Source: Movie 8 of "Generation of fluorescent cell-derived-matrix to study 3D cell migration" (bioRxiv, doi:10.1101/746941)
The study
The authors grow layers of NIH3T3 mouse fibroblasts for 8-9 days, then lyse them, leaving a thin, gel-like cell-derived matrix (CDM) containing fluorescent fibronectin. New cells are plated on this matrix and filmed in time-lapse, so that the cell and the surrounding network can be followed together.

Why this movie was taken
It illustrates the two-channel assay with one NIH3T3 fibroblast in the CDM. The cell expresses RFP-zyxin (red), a focal adhesion protein that reports where the cell anchors to its surroundings. Fibronectin in the matrix is shown in yellow. Three panels show the same field: left, RFP-zyxin; middle, fibronectin; right, the two merged. The printed clock is in hh:mm and runs from 00:00 to 05:45 over 70 frames, which works out to about 5 min per frame (interval inferred, not stated). Scale bar 25 µm. No drug treatment is mentioned.

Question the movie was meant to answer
What do the cell's shape, position and zyxin signal do over time in the matrix, and does the fibronectin network around it change?

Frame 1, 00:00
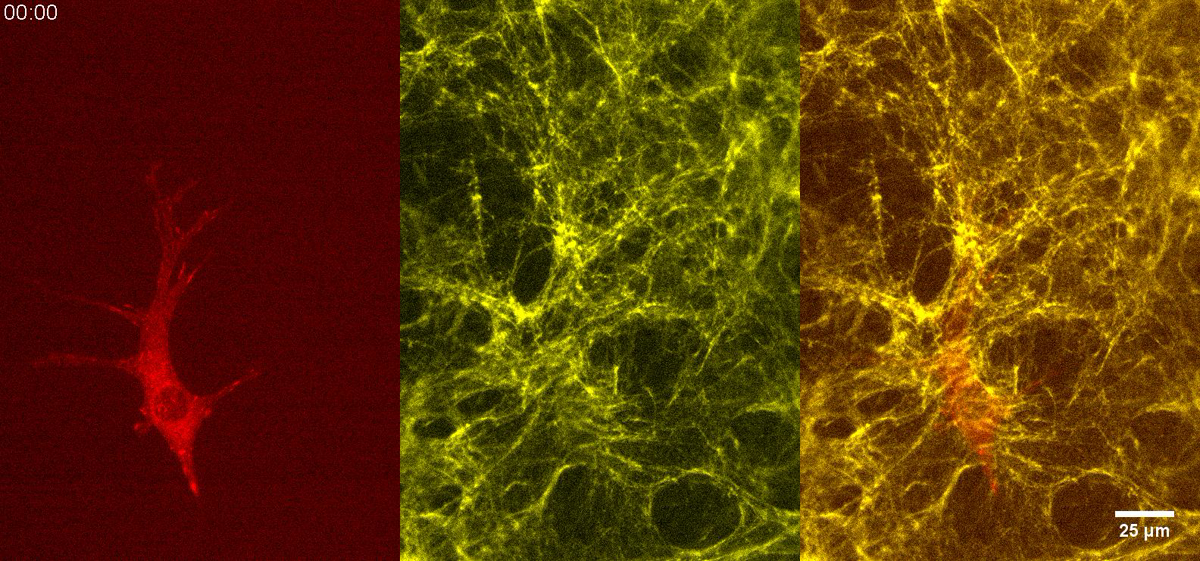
A single fibroblast is anchored in a fibronectin network left behind by earlier fibroblasts. Normally, integrins in the cell's membrane grip fibronectin and connect it through adaptor proteins to actin. Myosin II pulls on that actin, so the same adhesions that give the cell traction also load the fibres. Zyxin joins adhesions as they mature under tension and leaves when force drops, so RFP-zyxin streaks mark probable load-bearing sites, while its diffuse signal is the unbound cytoplasmic pool. Filming both partners tests whether the cell only follows the matrix or also pulls it out of shape.

At the start the cell is spread and strongly elongated, roughly 140 µm from tip to tip. Its nucleus, a dimmer oval in the zyxin pool, sits near a short tapered end, while a long arm forks into several branches at the other. That asymmetry suggests the branched arm is the front and the taper the tail, but only movement can confirm it. Short zyxin streaks lie along the branches and thin side processes, aligned with them as expected if each pulls along its axis. The arm runs beside dense fibronectin bundles that converge near it; whether this cell gathered them or simply found them cannot be told yet.

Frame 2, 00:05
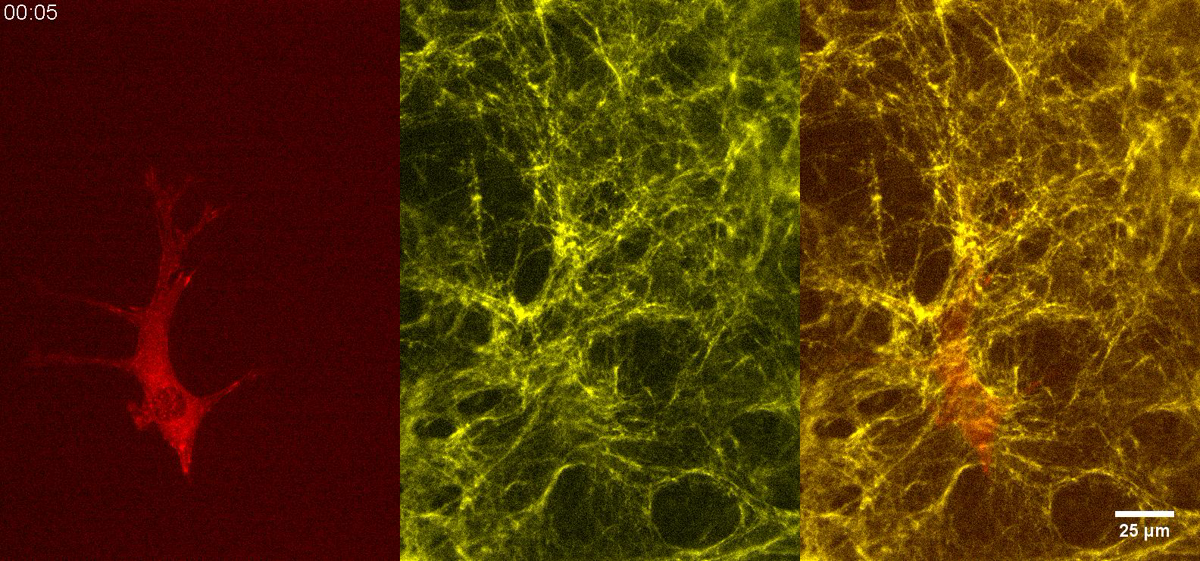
The cell pulls in its tapered end, the first movement to support calling that end the tail. The tip shortens by roughly 8 µm in about 5 min, while the nucleus stays almost in place and the forked arm gains no clear ground. This is tail retraction rather than movement of the whole cell. Probably myosin tension along the cell overcame the rear grip; whether the adhesions detached or slid cannot be resolved at this interval. Zyxin remains bright at the new tip, so the tail seems to have kept or rebuilt a loaded anchor.

A short spike on the side of the arm also draws in, with bright zyxin streaks still at its base, while the other long processes hold. The fibronectin bundles and the gaps between them keep their arrangement, even near the tail, so the tail probably slipped or let go without visibly dragging fibres. The dense fibronectin convergences show no sign yet of being gathered by this cell.

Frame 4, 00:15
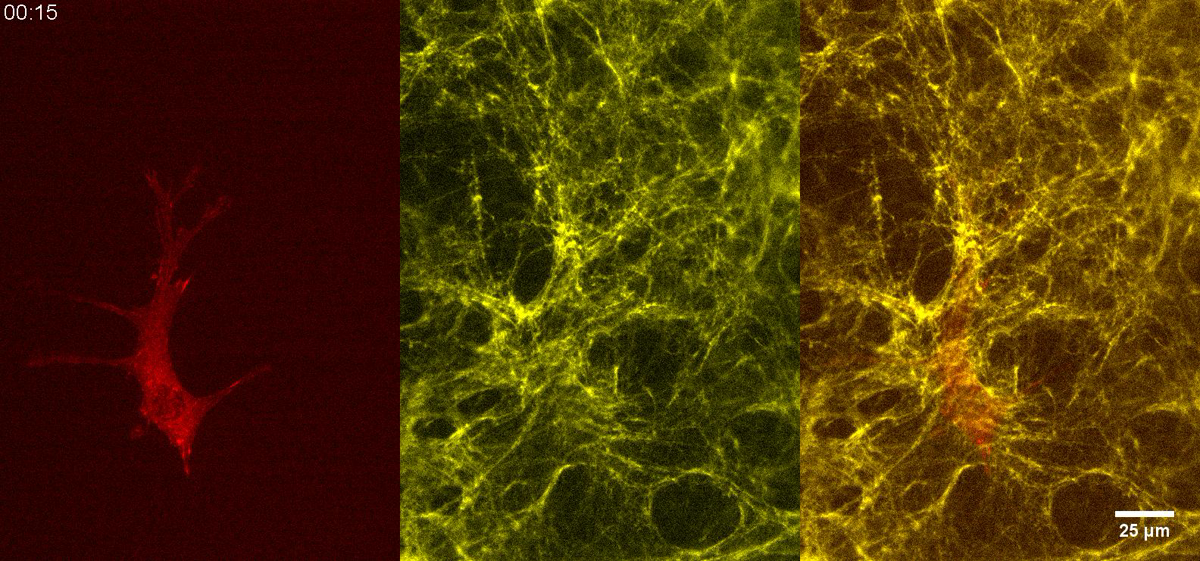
The fibroblast changes from pulling in its tail to holding its place and testing its surroundings. The nucleus and tail tip stay put, so the earlier retraction was a brief slip rather than the start of steady migration. Zyxin in the tail now forms several spots and short streaks behind the tip, suggesting that the rear grip has been redistributed over several adhesions.

Testing is strongest at the fork: the middle branch swings outward and its slender tip lengthens by roughly 8 µm, while the outer branch gains perhaps 5 µm. The process beside the nucleus lengthens by roughly 4-5 µm, while the zyxin streak along its shaft stays in place. This is what a clutch would look like: the adhesion holds to the matrix while actin assembly, probably, pushes the tip beyond it. The short spike on the arm does the opposite, its streaks shifting about 2-3 µm toward the body, perhaps as that adhesion slides under tension. A small lobe beside the nucleus withdraws and another appears nearer the tail, possibly ruffling or blebbing.

The fibronectin bundles keep their arrangement, even around the growing process, so any pulling is below what can be seen here.

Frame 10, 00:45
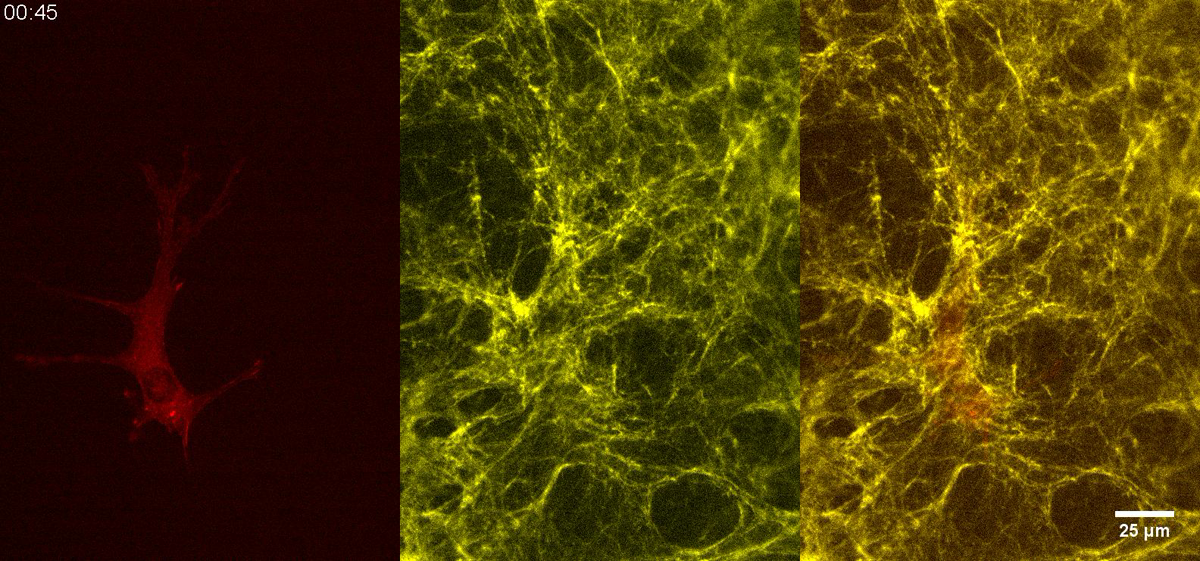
The fibroblast now moves toward its forked arm, the best evidence so far that this arm is the front. The outer branch lengthens gradually by roughly 16 µm and becomes slender, while the middle branch gains roughly 8 µm. The nucleus follows by about 7-8 µm. Actin assembly probably extends the branches, and contraction between front adhesions and a gripping rear would bring the body after them.

The tail tip stays near its old position while its shaft thins, as if it remains tethered and is stretched as the body leaves. Bright zyxin spots persist where the body meets it. The process beside the nucleus gives back about what it gained and ends in a blunt, zyxin-rich tip, so that extension was a temporary probe. Short lobes beside the nucleus come and go.

RFP-zyxin dims along with its background, so this need not mean lost adhesions. The fibronectin now begins to move: dense bundles beside the arm, near the root of the upper side process, shift roughly 2 µm forward and sideways, while fibres around the fork draw back by about 1 µm. This is the pattern expected if the cell pulls the matrix in from both ends, though the small backward shift at the front could partly be a whole-field change.

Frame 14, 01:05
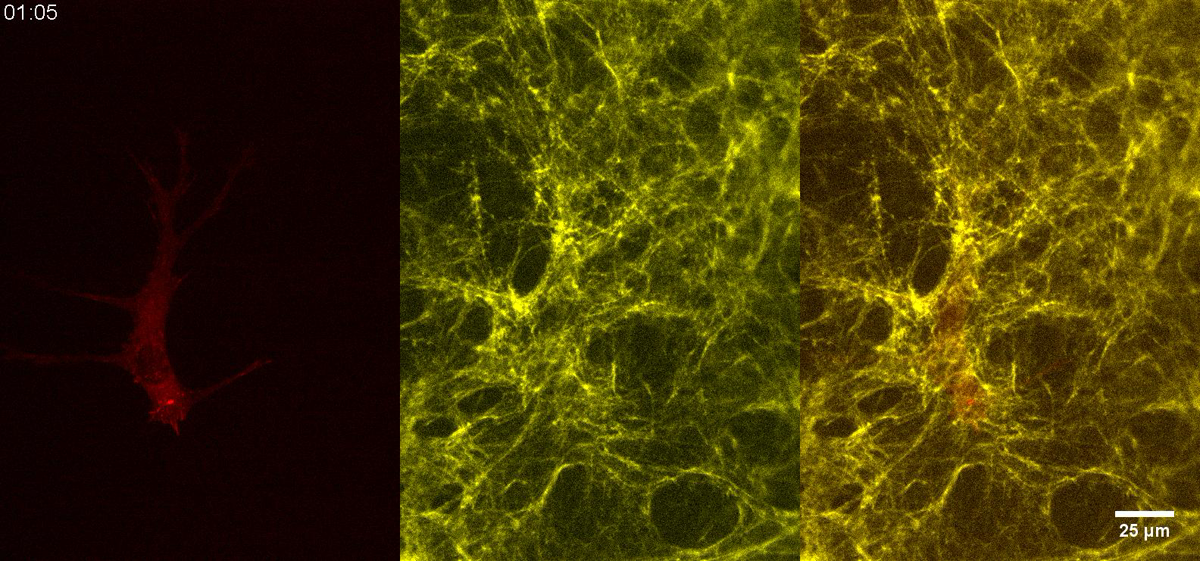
The fibroblast lets its stretched tail go and carries its body further toward the forked front. The tail tip withdraws by roughly 15 µm, most of it in the first 5 min, leaving a short spiky rim with zyxin streaks. The nucleus advances more gradually, by roughly 8-10 µm, while the middle branch gains perhaps 8 µm. Probably the tethered rear gave way under accumulated tension, and continued contraction then drew the body forward.

The brightest zyxin spot behind the nucleus creeps forward about 5 µm. An adhesion fixed to a stationary fibre would stay behind, so it may be a sliding adhesion or an internal accumulation, and its brightness alone does not prove a firm rear grip.

The process beside the nucleus quickly extends a slender tip, then partly retracts, another brief probe. Fibronectin bundles beside the arm, near the root of the upper side process, move forward by roughly 1.5 µm as the body advances. Probably the cell drags the matrix it still grips, although fibres near the released tail show no clear recoil.

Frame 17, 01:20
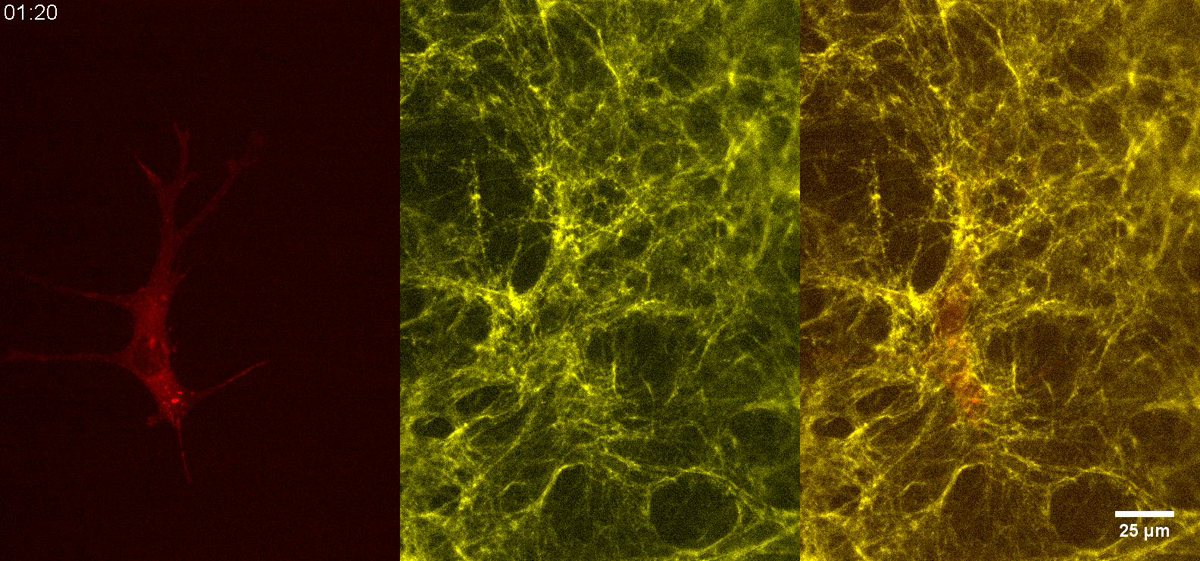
The fibroblast slows its advance and sends a thin process out of the rear it had just released. The old tail spike barely grows at first, then extends by roughly 15 µm in about 5 min and slows, ending about 20 µm beyond its earlier tip. The nucleus creeps only 3-4 µm the other way, too little to explain this as a tail stretched by a departing body. The process passes the anchorage abandoned at 00:45 but stays within ground the tail held at 00:00, so regrowth along an unseen retraction fibre or an adhesive track cannot be excluded. Probably lowered tension at the rear let actin assembly push out again, so the cell's front-rear polarity may not be firmly fixed.

The brightest zyxin spot behind the nucleus shifts only about 2-3 µm, which fits the slowed body but does not settle what it is. Zyxin patches appear by the nucleus, though a brighter image exaggerates them. The forked branches mostly hold; swellings on the outer branch appear and vanish within minutes, perhaps moving cytoplasm or ruffles.

Fibronectin alongside the arm moves forward by about 1.5 µm, while fibres around the new rear process stay put. Traction, or relaxation of fibres the front had pulled back, could cause this.

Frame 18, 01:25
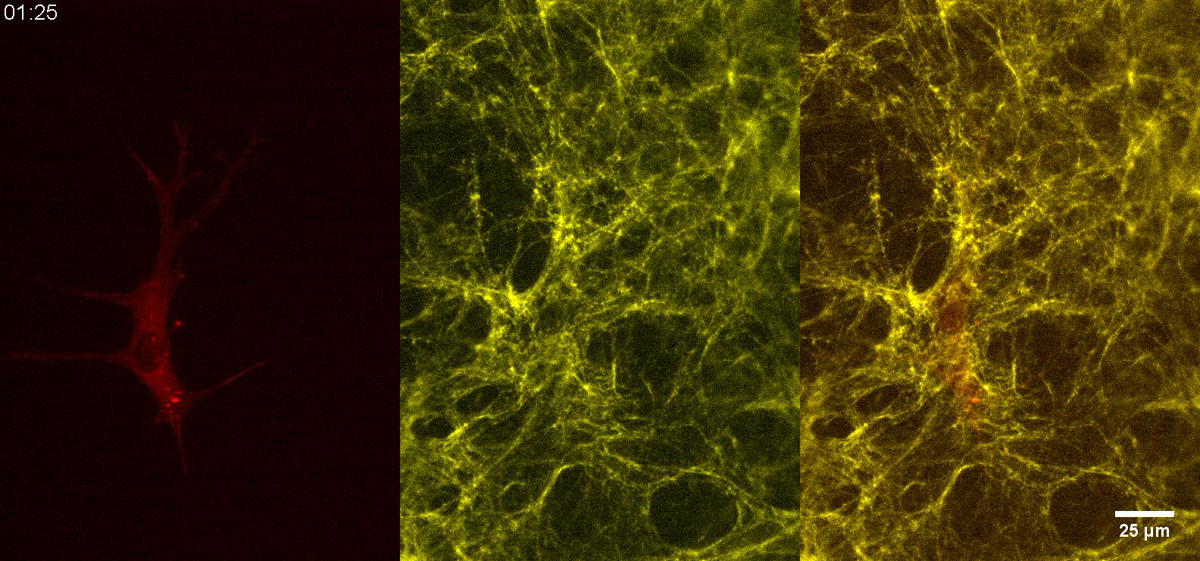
The fibroblast's new rear process stalls and draws back slightly while its front resumes probing. The rear tip shortens by roughly 3-4 µm, giving back only a small part of its recent growth, and the nucleus keeps creeping forward, by about 2 µm. Actin assembly at the rear has probably fallen behind retrograde pull, so this looks more like a probe than a reversal of polarity. At the fork, the short inner branch sends out a faint, slender tip of perhaps 8-10 µm, while the middle and outer branches largely hold their reach.

The zyxin patch by the nucleus shrinks to a compact spot, whereas the bright spots behind the nucleus persist near the base of the rear process. A small zyxin-containing body appears just outside the cell edge beside the nucleus, possibly a bleb or the tip of a process too thin to see.

The fibronectin bundles and gaps keep their layout, including around the fork, so this probing causes no visible remodelling.

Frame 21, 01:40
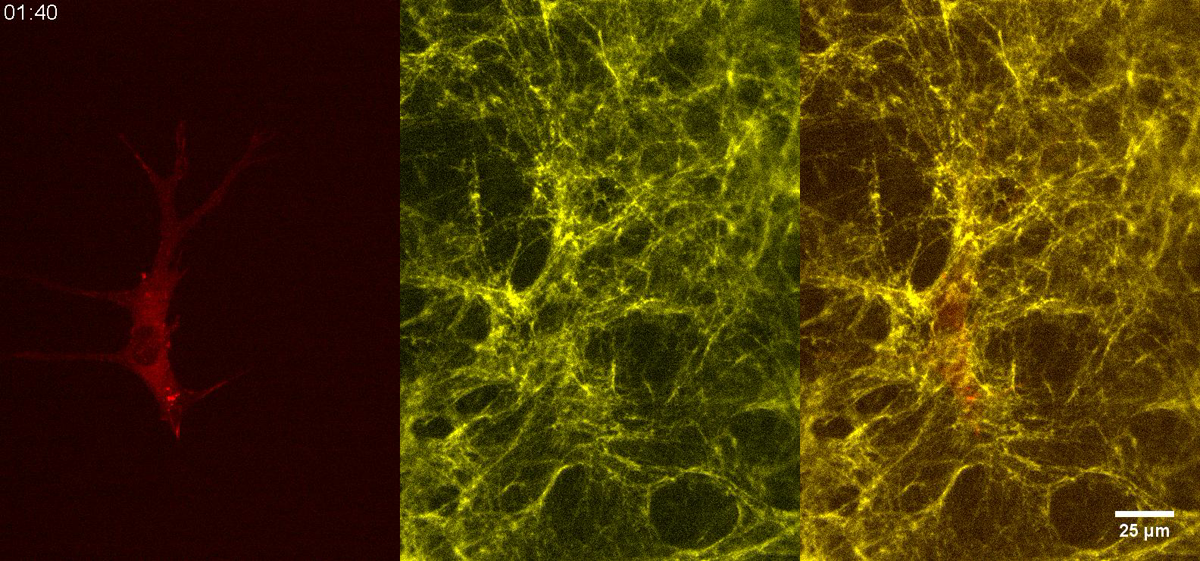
The fibroblast abandons its rear probe and keeps its forked front, which supports the earlier view that the rear extension was not a polarity reversal. The rear process loses roughly 15 µm, fastest in the first 5 min and then slowing, until it is a short spiky stub with zyxin at its tip. The side process nearest it shortens more gradually, by about 6 µm, and its zyxin streak weakens. Probably neither built adhesions strong enough to resist contraction.

At the fork, the inner branch's faint slender tip persists and becomes easier to see along its length, though the brighter image exaggerates this. The outer branch loses its side swellings, then splays at its end. The nucleus advances by only about 3 µm, so most of the rear retraction has not yet become body movement. The compact zyxin spot by the nucleus is gone by 01:35.

The small body beside the nucleus gives way to short processes joined to the cell edge, favouring protrusion over a detached bleb. The zyxin spots behind the nucleus hold as the tail withdraws. Fibronectin along the arm and fork base moves forward by about 1.5 µm, so the network ahead of the nucleus is being shifted even while the body barely moves.

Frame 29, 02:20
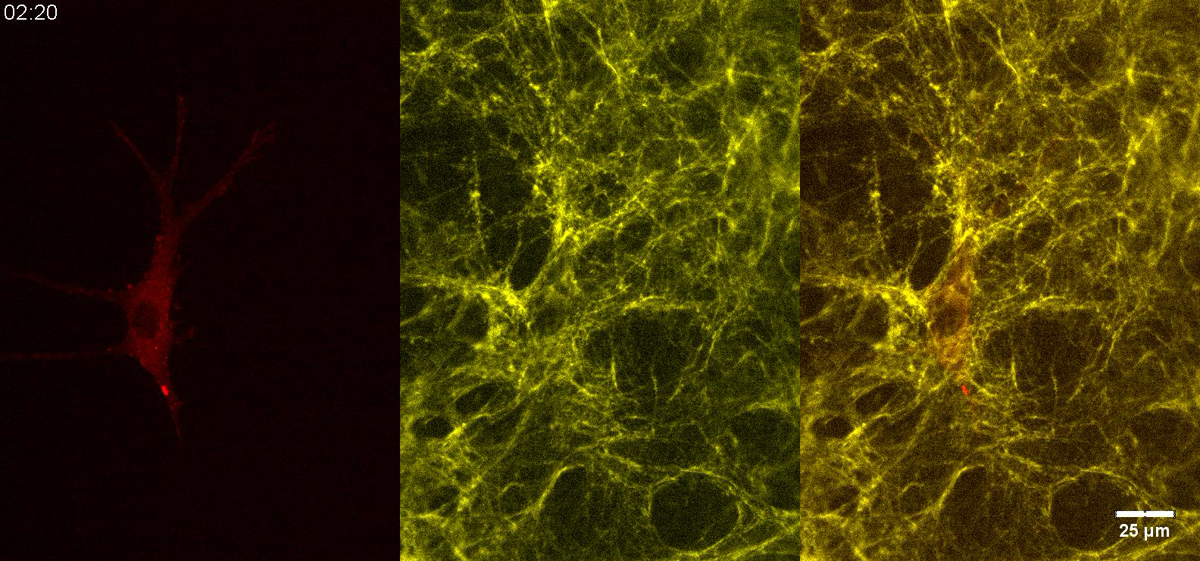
The fibroblast now turns rear retraction into faster body movement, ending the slow creep of the previous note. The rear side process collapses from roughly 25 µm to a stub within about 15 min, while the tail also shortens. The nucleus gains most of its roughly 10 µm forward shift by about 02:00 before slowing. Middle and inner branches advance gradually by roughly 8-11 µm, and the outer branch largely holds with a splayed end. Probably those front grips outlasted the rear ones, letting contraction draw the body forward.

The zyxin spots near the tail condense into one compact streak that shifts only about 3-4 µm, so the nucleus pulls away and the rear narrows. That lag favours a rear adhesion, perhaps sliding, over an accumulation simply carried with the body. A slender tail tip later regrows beyond it, with some back-and-forth.

Short processes beside the nucleus keep flickering. Fibronectin beside the arm moves forward by roughly 2 µm, most of it by 02:00 and slowing with the nucleus, so the body's step shifts the network alongside. Fibres around the fork also move forward by about 2 µm, perhaps relaxing after being drawn back earlier.

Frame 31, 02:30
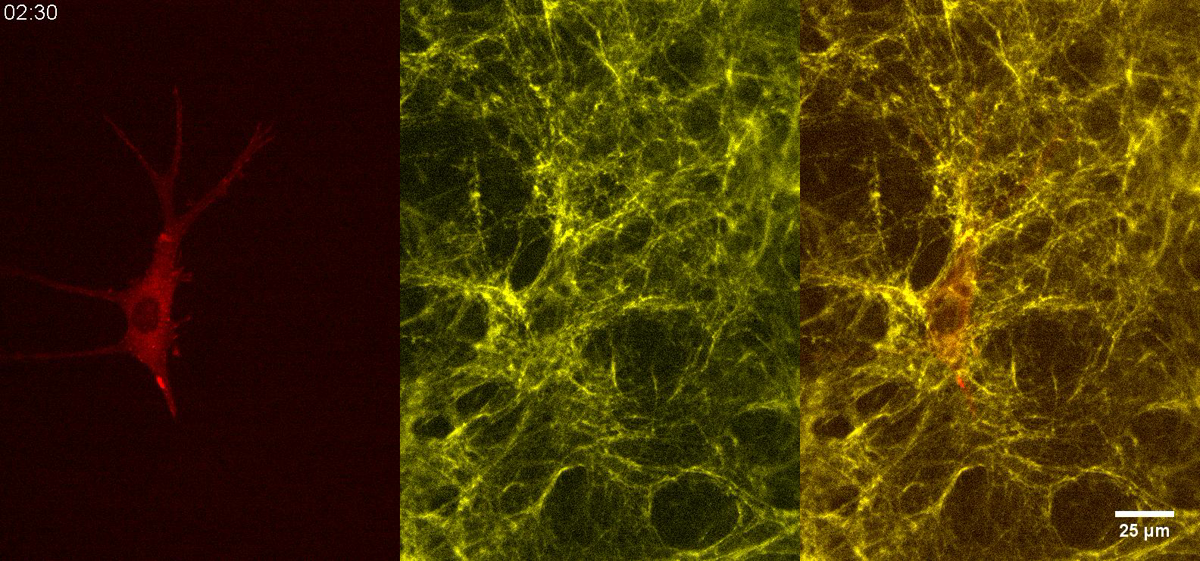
The fibroblast drops its latest tail extension and draws the rear toward its body. The slender tip holds for about 5 min, then withdraws by roughly 12 µm into a short spike with zyxin along it. Probably its distal grip failed under contraction, as in the earlier rear probe.

The compact zyxin streak persists and shifts about 3 µm forward, mostly as the tip retracts, while the nucleus barely moves. The streak therefore closes on the nucleus, which fits a rear adhesion sliding under tension, although a zyxin accumulation carried by the contracting tail is still possible.

At the front, the inner and middle branches gain about 4 µm each, and zyxin gathers at the base of the forked arm, perhaps a new anchor. A brighter image exaggerates this, so persistence will be the test. Short processes beside the nucleus keep turning over, while the two long side processes hold.

The fibronectin bundles and gaps keep their layout, so neither the tail's release nor the streak's movement visibly drags fibres.

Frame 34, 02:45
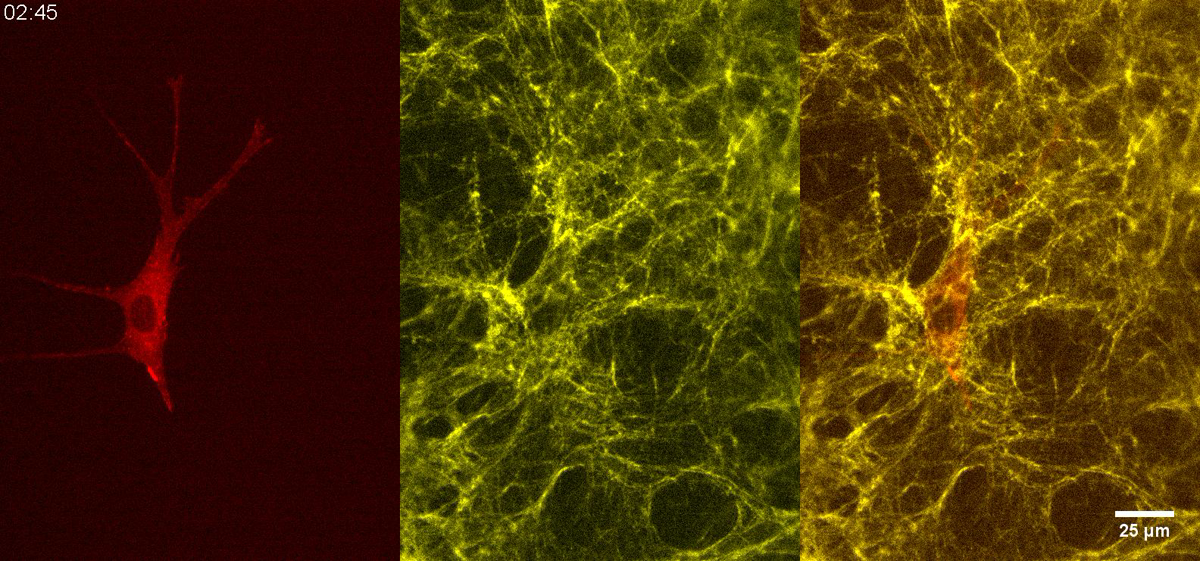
The fibroblast stalls again but keeps adjusting its grips at both ends. The zyxin streak in the tail slides about 4-5 µm toward the nucleus, slowing as it goes, while the nucleus stays nearly put and the tail tip shortens by only about 3 µm. Because it moves farther than either, simple carriage with the retracting tip is less likely; it is probably a rear adhesion slipping inward under actomyosin tension.

The zyxin patch at the base of the forked arm fails the persistence test: it breaks up within 5 min and is gone by 02:40, so it was not a lasting anchor there. A thin process with a zyxin-rich tip also springs from the flank and vanishes within 5 min, and this flank then becomes smoother as most short probes withdraw.

Protrusion continues at the front: the middle branch gains roughly 4-5 µm and splays at its tip, while the outer branch keeps its fan. Fibronectin beside the sliding streak stays within about 0.5 µm of its place, favouring slip over fibre dragging, while bundles beside the arm creep forward by about 1 µm.

